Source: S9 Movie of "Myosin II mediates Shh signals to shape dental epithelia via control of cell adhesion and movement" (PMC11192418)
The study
The authors use mouse genetics, cultured embryonic mandibles and live imaging to ask how Shh signalling and non-muscle myosin II act in the dental epithelium as the incisor bud grows into the tissue below.

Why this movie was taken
It is the Shh-inhibited condition in a set with a vehicle (ethanol) control and two drug-combination conditions. A sagittal slice of an E13.0 mandible (Methods say E12.5 at dissection) was incubated for 3 h with cyclopamine, a Hedgehog pathway inhibitor, then filmed by two-photon microscopy. Membranes carry the mTmG reporter: green where Cre has acted (K14-CreER, epithelium), red where it has not. Dots and lines are manually tracked epithelial cells from the posterior region of the bud; track colour gives displacement, 0 to 30 µm, apparently one value per track. Other figures in the paper place anterior to the left; this is not stated for this movie. One panel; one frame every 5 min, clock in h:min, 00:00 to 04:55. Scale bar 20 µm.

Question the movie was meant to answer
How do the tracked posterior cells of the incisor bud move, relative to its midline, when Shh signalling is inhibited?

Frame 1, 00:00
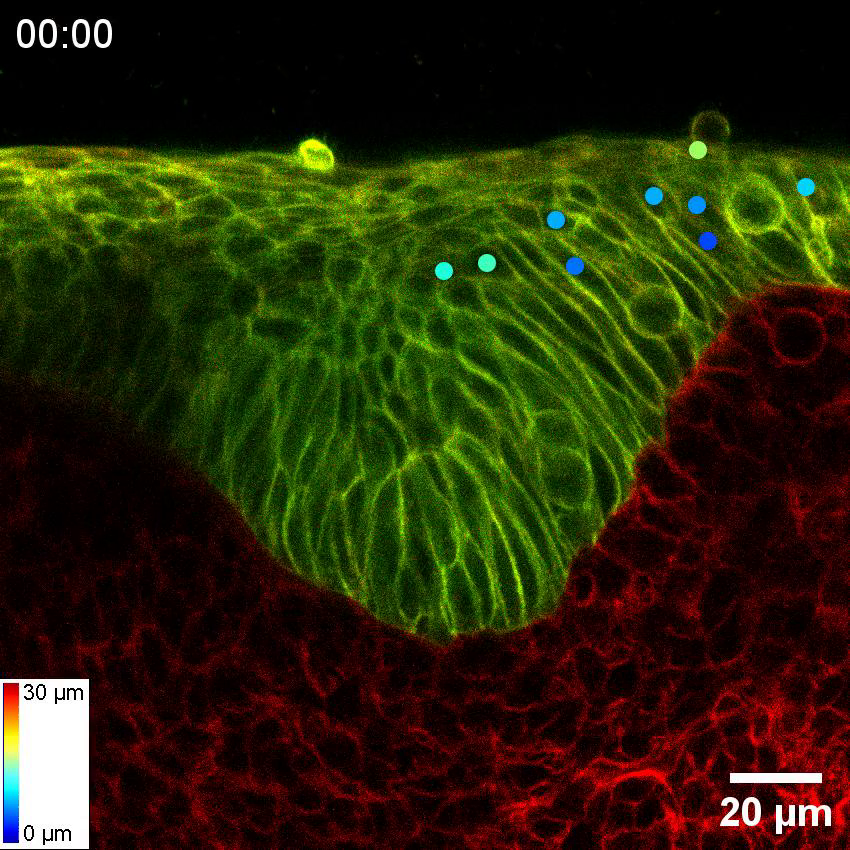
The system is an early incisor bud, an epithelial ingrowth into jaw mesenchyme. K14-CreER has switched the membrane reporter in the epithelium, while the mesenchyme keeps the unrecombined form, so the tissue boundary is sharp. Long, narrow basal cells line this boundary; smaller, rounder suprabasal cells fill the core, beneath flattened surface cells. In other work on tooth buds, Shh made by the epithelium supports invagination partly through cell rearrangement, and suprabasal cells can intercalate toward the midline, narrowing the bud's neck as it deepens. Cyclopamine blocks Smoothened, so the test is whether posterior cells still move toward the midline without that signal.

After 3 h in the drug, the bud is still an organized epithelium, reaching roughly 100 µm below the surface. Posterior cells remain elongated and slant from the boundary up toward the midline, while those at the tip fan out, so blockade has not abolished cell elongation or alignment. Several large, rounded cells in the posterior epithelium are probably in mitosis. The nine tracked cells lie in the upper posterior bud, from near the midline to the posterior shoulder. Their track values are mostly low, with the highest around 15 µm, suggesting modest net movement; its direction cannot be read yet.

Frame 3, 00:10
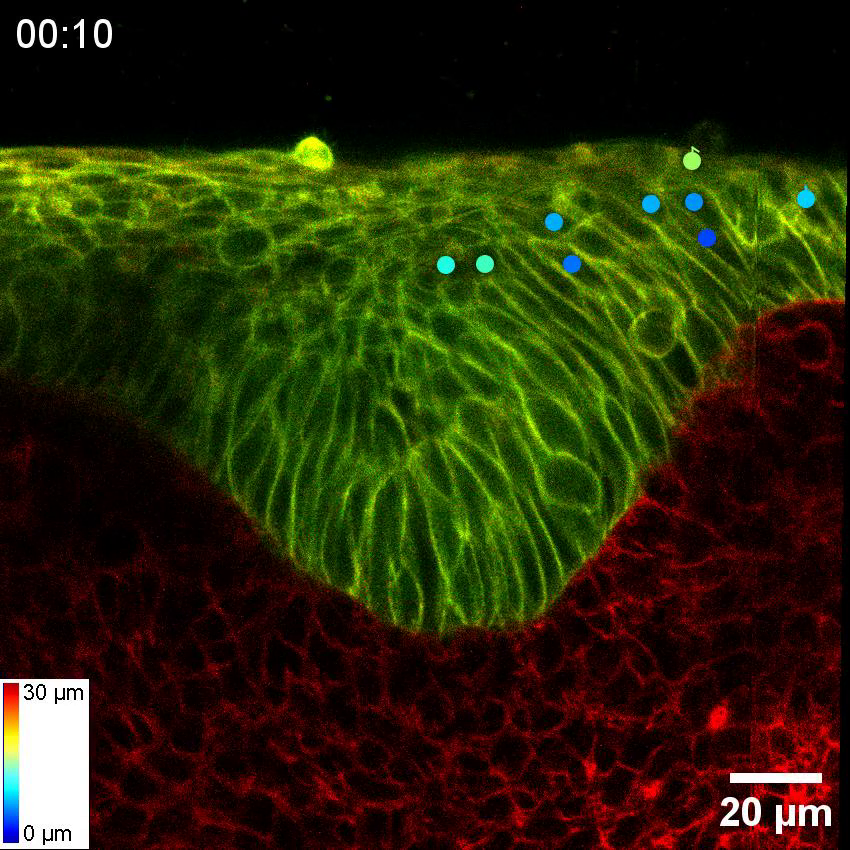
The posterior cells make little progress toward the midline in these first ten minutes. Most tracked cells shift by about 2 µm or less with no shared direction, and the two nearest the midline keep their neighbour relationship. The largest steps, about 2.5 to 3 µm, belong to the surface and most posterior cells and point down toward the mesenchyme. The epithelium–mesenchyme boundary at the posterior shoulder drops even further, by 4–5 µm, while the bud tip rises about 1 µm, so these steps probably reflect tissue tilting or a change of optical plane, not active cell migration.

The slice does seem to sit at a slightly different depth at 00:10, because membrane outlines change abruptly across both tissues. The disappearance of the large rounded cell at the posterior shoulder therefore cannot be read as division. Two other rounded posterior cells persist, consistent with mitosis, but no daughters are visible. Basal cells stay elongated and slanted, and the tip does not sink, so there is no measurable invagination yet.

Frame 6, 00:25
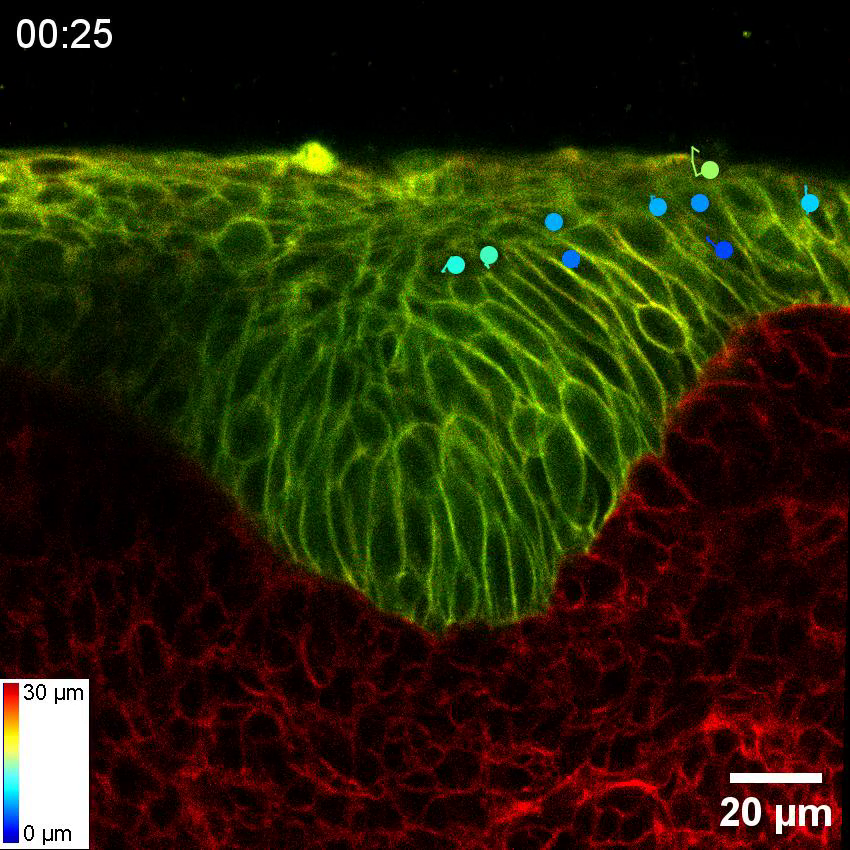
Posterior cells still do not converge on the midline. The clearest movement over these 15 min runs the other way: the surface cell and one cell in the upper posterior epithelium each move about 4.5 µm, mainly away from the midline, and most of the others shift by only 1–2 µm. The two cells closest to the midline stay neighbours, one moving slightly posteriorly and the other toward the surface, so they show no sign of intercalating.

Landmarks in the anterior epithelium hold still, so the posterior shift is not drift of the whole slice. It could reflect local relaxation of the tissue or slight tilting, with loss of inward pulling under cyclopamine only one possibility.

Both rounded posterior cells change form at 00:15. The lower one becomes a small ring beside a second oval profile and is then lost; the upper one becomes a small profile under a bright membrane cap, then a narrower oval by 00:25. Paired profiles like these could be daughters just after cytokinesis, but both cells change together while the outlines shift between depths, so division cannot be claimed. Basal cells remain elongated and slanted, and the bud does not measurably deepen.

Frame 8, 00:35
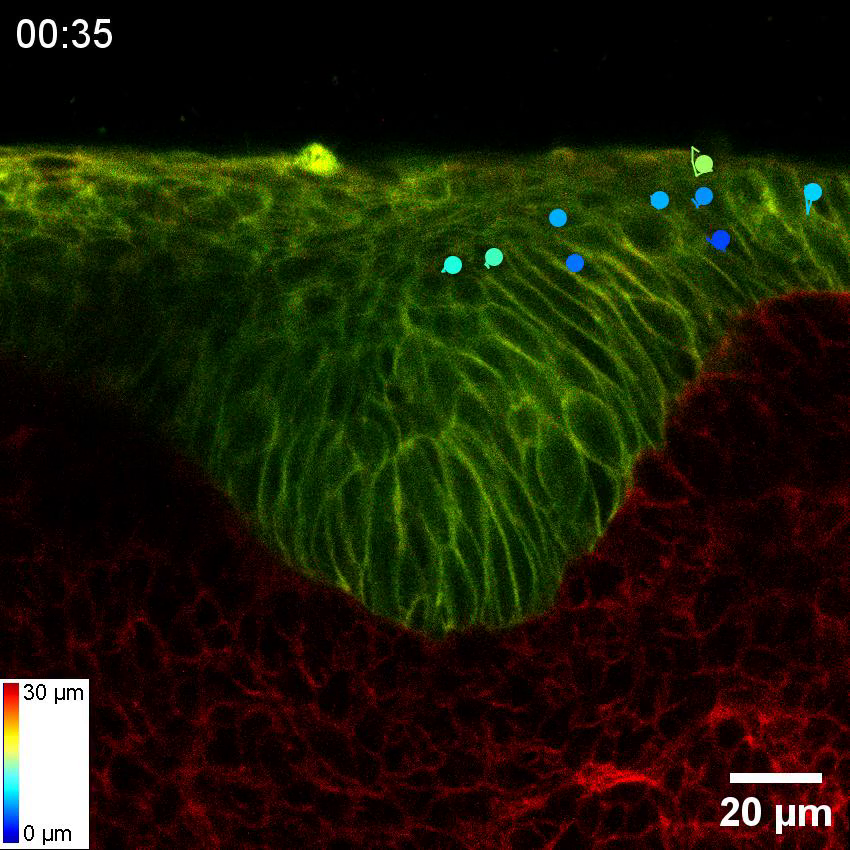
The posterior cells still do not converge on the midline. Those farther back rise toward the surface by about 1.5–2.5 µm over these 10 min, with little horizontal progress. The epithelium–mesenchyme boundary at the posterior shoulder rises by a similar 2.5 µm, undoing its earlier drop, so the cells are probably being carried with the tissue or seen at a slightly different depth, not migrating. The surface cell also recovers part of its earlier posterior shift, which weakens the idea of a steady relaxation caused by cyclopamine.

The two cells closest to the midline move slightly apart, by just over 1 µm, one anteriorly and the other posteriorly. That is too small to call intercalation.

The upper rounded posterior cell gives way to a more elongated outline with no daughter pair. It may have elongated, or the plane now cuts it differently, since membranes also fade across the anterior tissue. The basal cells remain slanted and the tip holds its depth.

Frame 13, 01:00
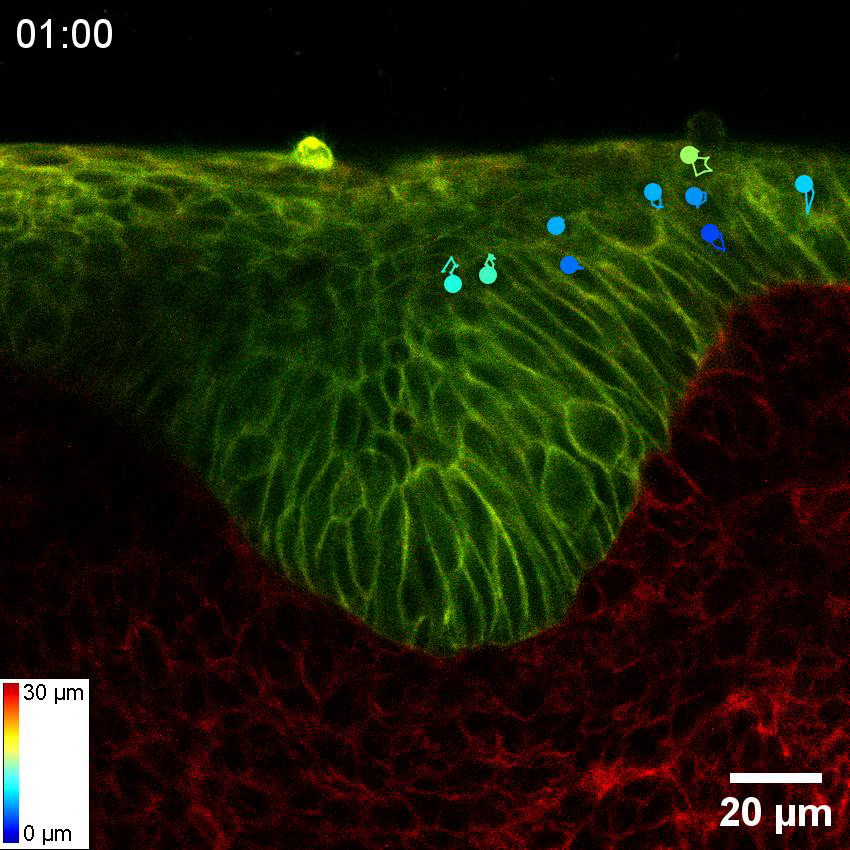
The core of the bud now moves down, the first sustained directional movement in this condition. The two tracked cells nearest the midline descend about 4 µm over 25 min, in small successive steps, and the bud tip drops by about 3.5 µm. Because cells and tip move together and the two cells stay neighbours, they are probably carried down with the bud rather than travelling through it. Meanwhile the posterior shoulder and the surface above it rise about 2.5 µm. Core and shoulder moving in opposite directions fits tilt of the tissue or a gradual change of optical plane at least as well as deepening, so continued invagination under cyclopamine is only a possibility.

The cells farther back shift about 1.5–3 µm toward the midline, mostly reversing their earlier outward movement; roughly 1 µm of this is shared by an anterior surface cell. Active convergence remains unproven.

Two large oval cells, lying next to each other in the lower posterior epithelium, persist without dividing. Neighbouring basal cells keep their slant, so tissue alignment is maintained.

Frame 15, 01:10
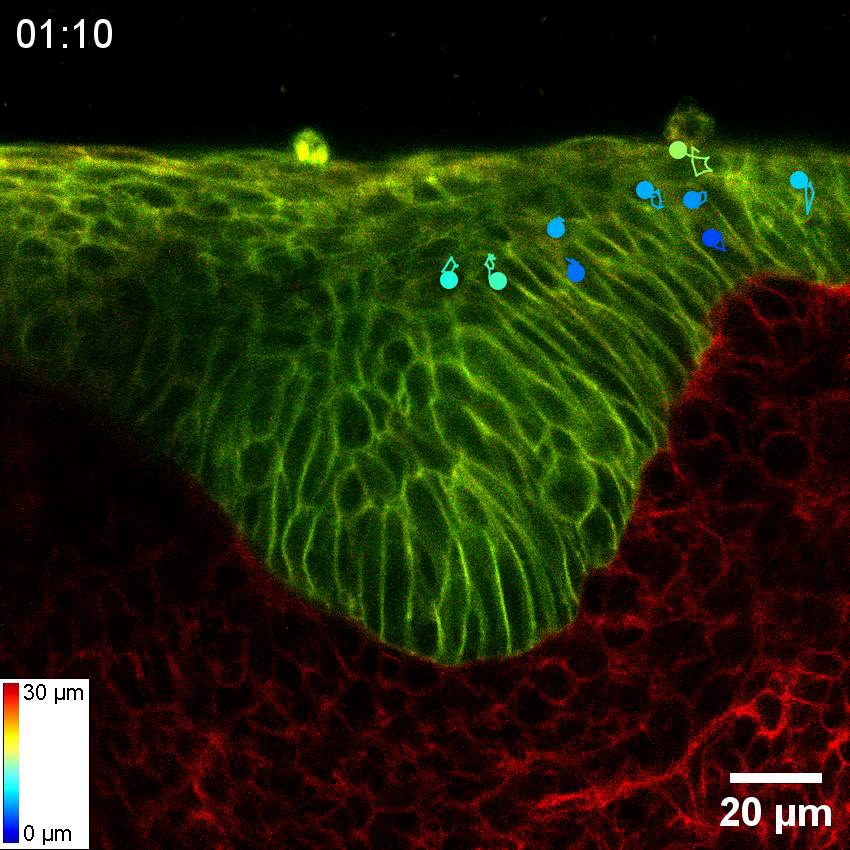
The posterior epithelium does not converge as a unit: over these 10 min its superficial and deeper cells move in opposite directions. The tracked surface cell shifts about 2.5–3 µm toward the midline, alongside a rounded cell lying on that surface, and a cell just beneath follows by about 2 µm. This is probably the covering layer sliding as a sheet, not cells migrating individually.

Deeper down, the two cells nearest the midline separate, their spacing growing from about 7.5 to 10.5 µm in two successive steps. The posterior one moves away and down, and the cell behind it does likewise. That is opposite to convergence under cyclopamine, although one interval cannot establish the cause.

The bud tip drops another 3 µm, but the more anterior midline cell rises slightly, weakening my earlier idea that these cells ride down with the tip. Mesenchymal outlines also change abruptly, so a shift in optical depth may contribute to the apparent deepening and explain the loss of the upper rounded cell; no daughters appear.

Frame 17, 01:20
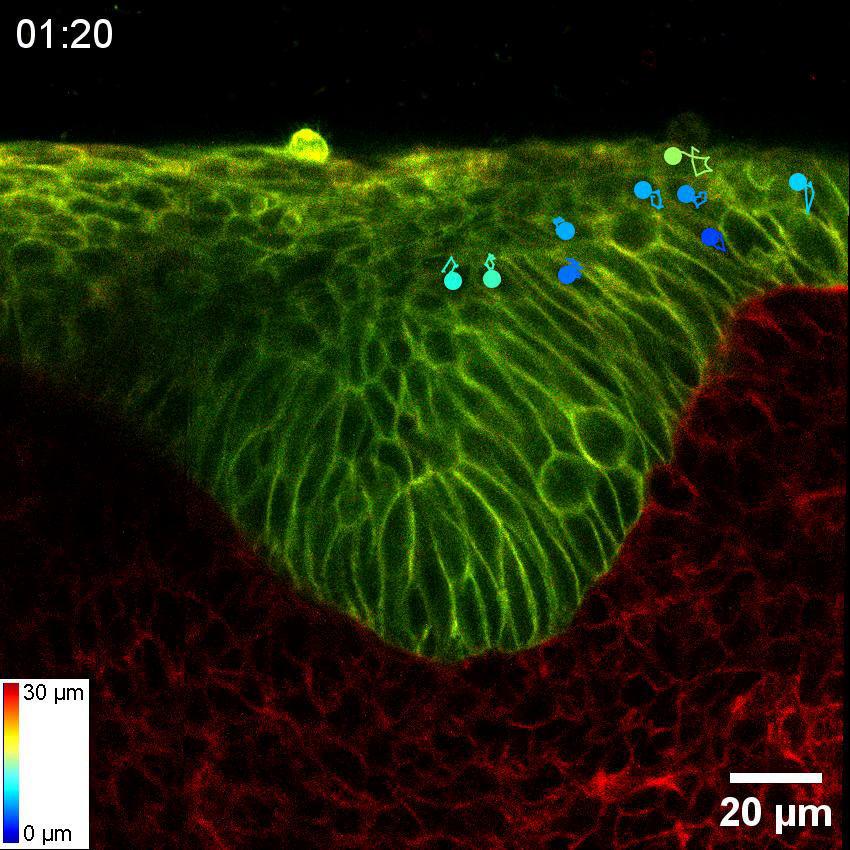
The two cells nearest the midline draw back together, their spacing falling from about 10.5 to 8.5 µm as the anterior one moves posteriorly and the other anteriorly. The separation at 01:10 was therefore not sustained; these neighbours fluctuate around one another without intercalating. The pair just behind them also lacks a shared direction: the upper cell shifts about 2 µm away from the midline and the deeper one ends about 2 µm closer. Under cyclopamine, posterior movement remains local jostling. The surface cell's shift toward the midline slows to about 1 µm, giving little support for continued sliding of the covering layer.

In the lower posterior epithelium, the upper of the two large cells, blurred at 01:10, returns sharply beside its neighbour, so its loss was a depth effect. Both were ovals at 01:00 and are now nearly circular, the upper one about 13 µm wide. Two adjacent cells have therefore probably rounded for mitosis; they keep their full size and are not daughters of one division. The outlines at the posterior shoulder change too, so depth still shifts. The bud tip holds its depth, so the earlier deepening does not continue.

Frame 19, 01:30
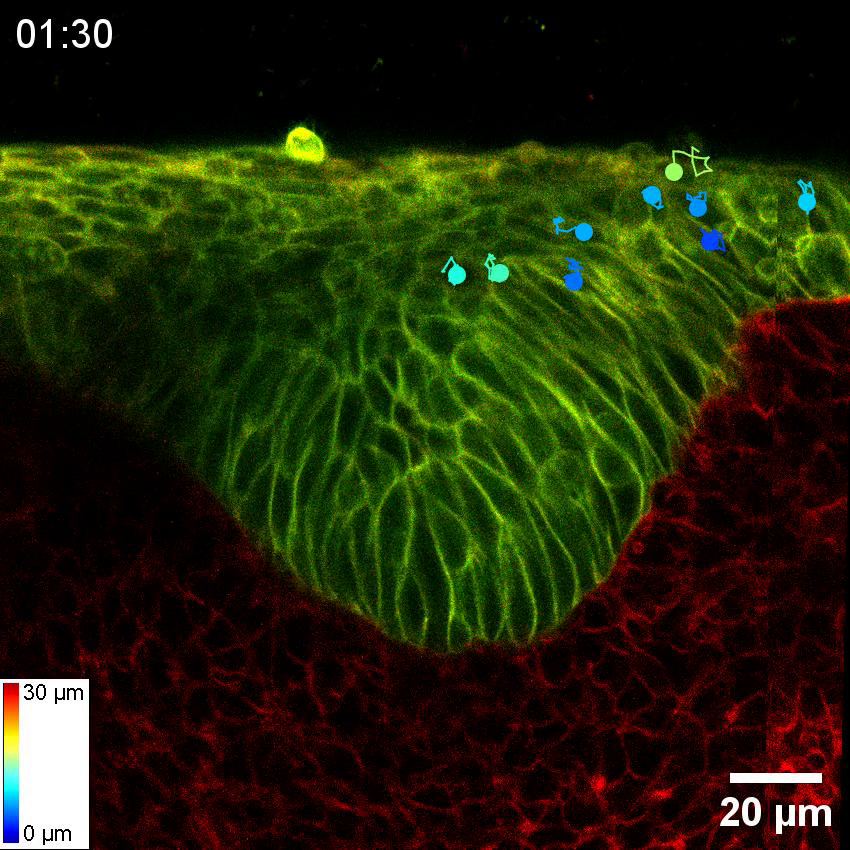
The posterior cells again fail to converge: the upper of the two cells just behind the midline pair moves about 4 µm away from the midline, in two successive steps. The midline pair drifts the same way by only 1–2 µm, stays adjacent and does not intercalate. Farther back, the surface cell and most posterior cell drop about 3.5–4 µm, while the epithelium–mesenchyme boundary at the shoulder falls by about 3–4 µm, so much of their motion is probably carried by the tissue. The anterior surface barely moves, which argues against drift of the whole slice.

The bud tip rises about 2 µm, undoing much of the earlier apparent deepening. With tip and shoulder moving oppositely, tilt or changing optical depth is likelier than reversed invagination. Both large round cells in the lower posterior epithelium blur out within five minutes. At 01:30 the lower one returns as a faint circle, beside a smaller rounded profile where the upper one lay. That smaller profile may be a shallower cut through the same cell or a product of its division; this frame cannot tell. Basal cells keep their slant under cyclopamine.

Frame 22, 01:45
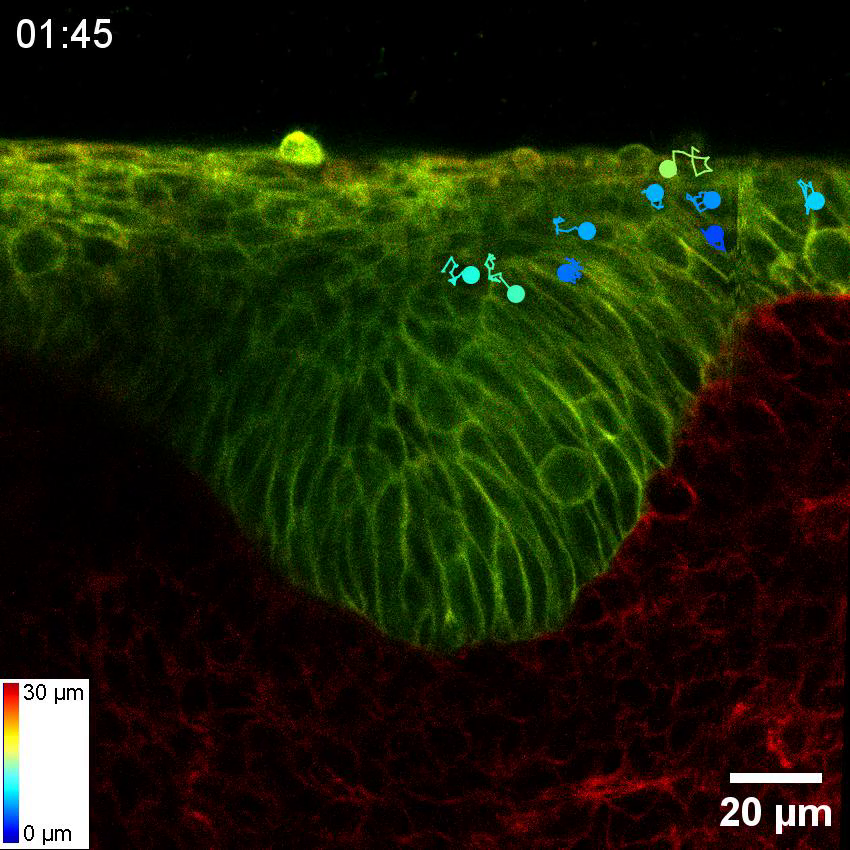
The two cells nearest the midline now move away from it. The posterior one travels about 6 µm down and back, mostly between 01:35 and 01:40, along the slant of the elongated basal cells; its anterior neighbour follows by about 3 µm. They remain neighbours, without intercalating. The bud tip holds its depth and an anterior surface cell shifts only slightly the other way, so neither sinking of the bud nor simple drift of the slice explains this. Local rearrangement is possible under cyclopamine, though a depth change could contribute.

Other posterior cells disagree: the deeper cell behind this pair moves about 2.5 µm toward the midline and surface, one farther back moves about 3.5 µm away, and the rest shift by 2 µm or less. There is still no collective convergence.

The upper of the two large round cells has probably divided. At 01:35 its neighbour is sharp and full-sized again, but in its own place lie two smaller profiles, stacked along the slant of the basal cells with bright membrane between them; the lower is about 9 µm wide, against about 13 µm for the round cell before. Both leave the plane by 01:40, so a depth shift is not excluded. The neighbour stays round and undivided, so it is probably still in mitosis.

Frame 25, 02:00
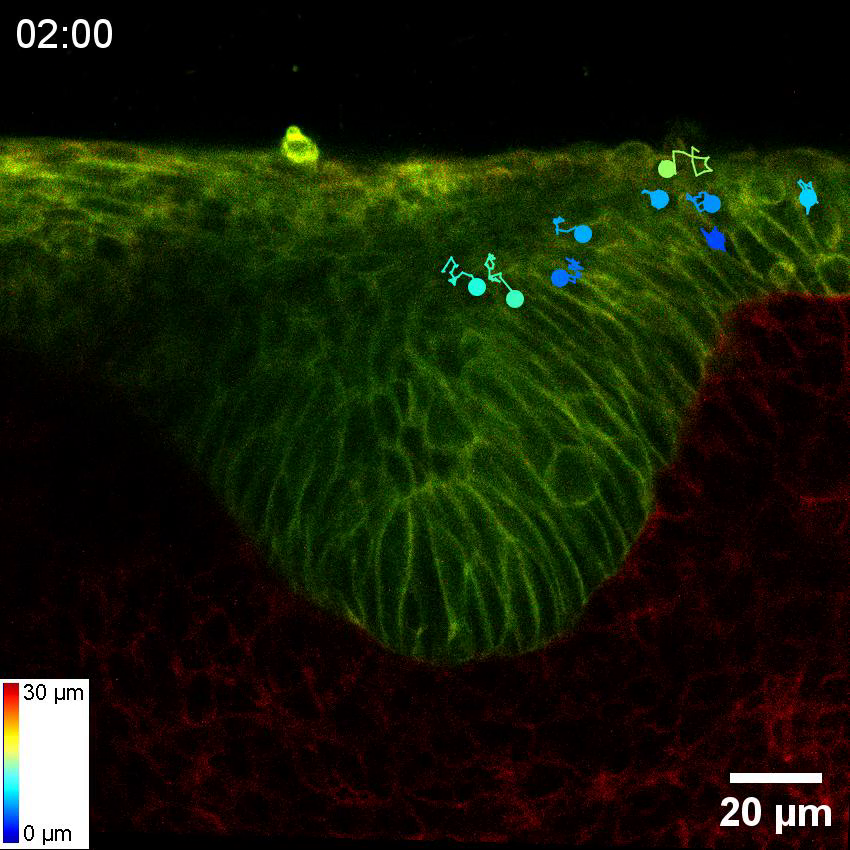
The two cells nearest the midline sink again, but with the bud rather than through it. They end about 1–3 µm deeper and the tip about 2.5 µm deeper; the posterior cell and the tip both drop until 01:55, then partly recover. Meanwhile the epithelium–mesenchyme boundary at the posterior shoulder, the surface cell and the most posterior cell rise about 2 µm and fall back. Such opposing, reversible motion suggests tilt or changing optical depth more than steady invagination.

The midline pair closes from about 10.5 to 8.5 µm as the anterior cell follows its neighbour, without intercalating. The posterior cell keeps the outward displacement it gained by 01:45. Only the deeper cell behind them and the most posterior cell end clearly closer to the midline, by about 1.5 µm, so under cyclopamine there is still no collective convergence.

The remaining lower round cell fades and returns undivided. It was oval at 01:00 and has been round since about 01:05, so it has stayed rounded for nearly an hour. Mammalian mitosis usually takes about an hour or less, so mitosis still fits but is becoming long.

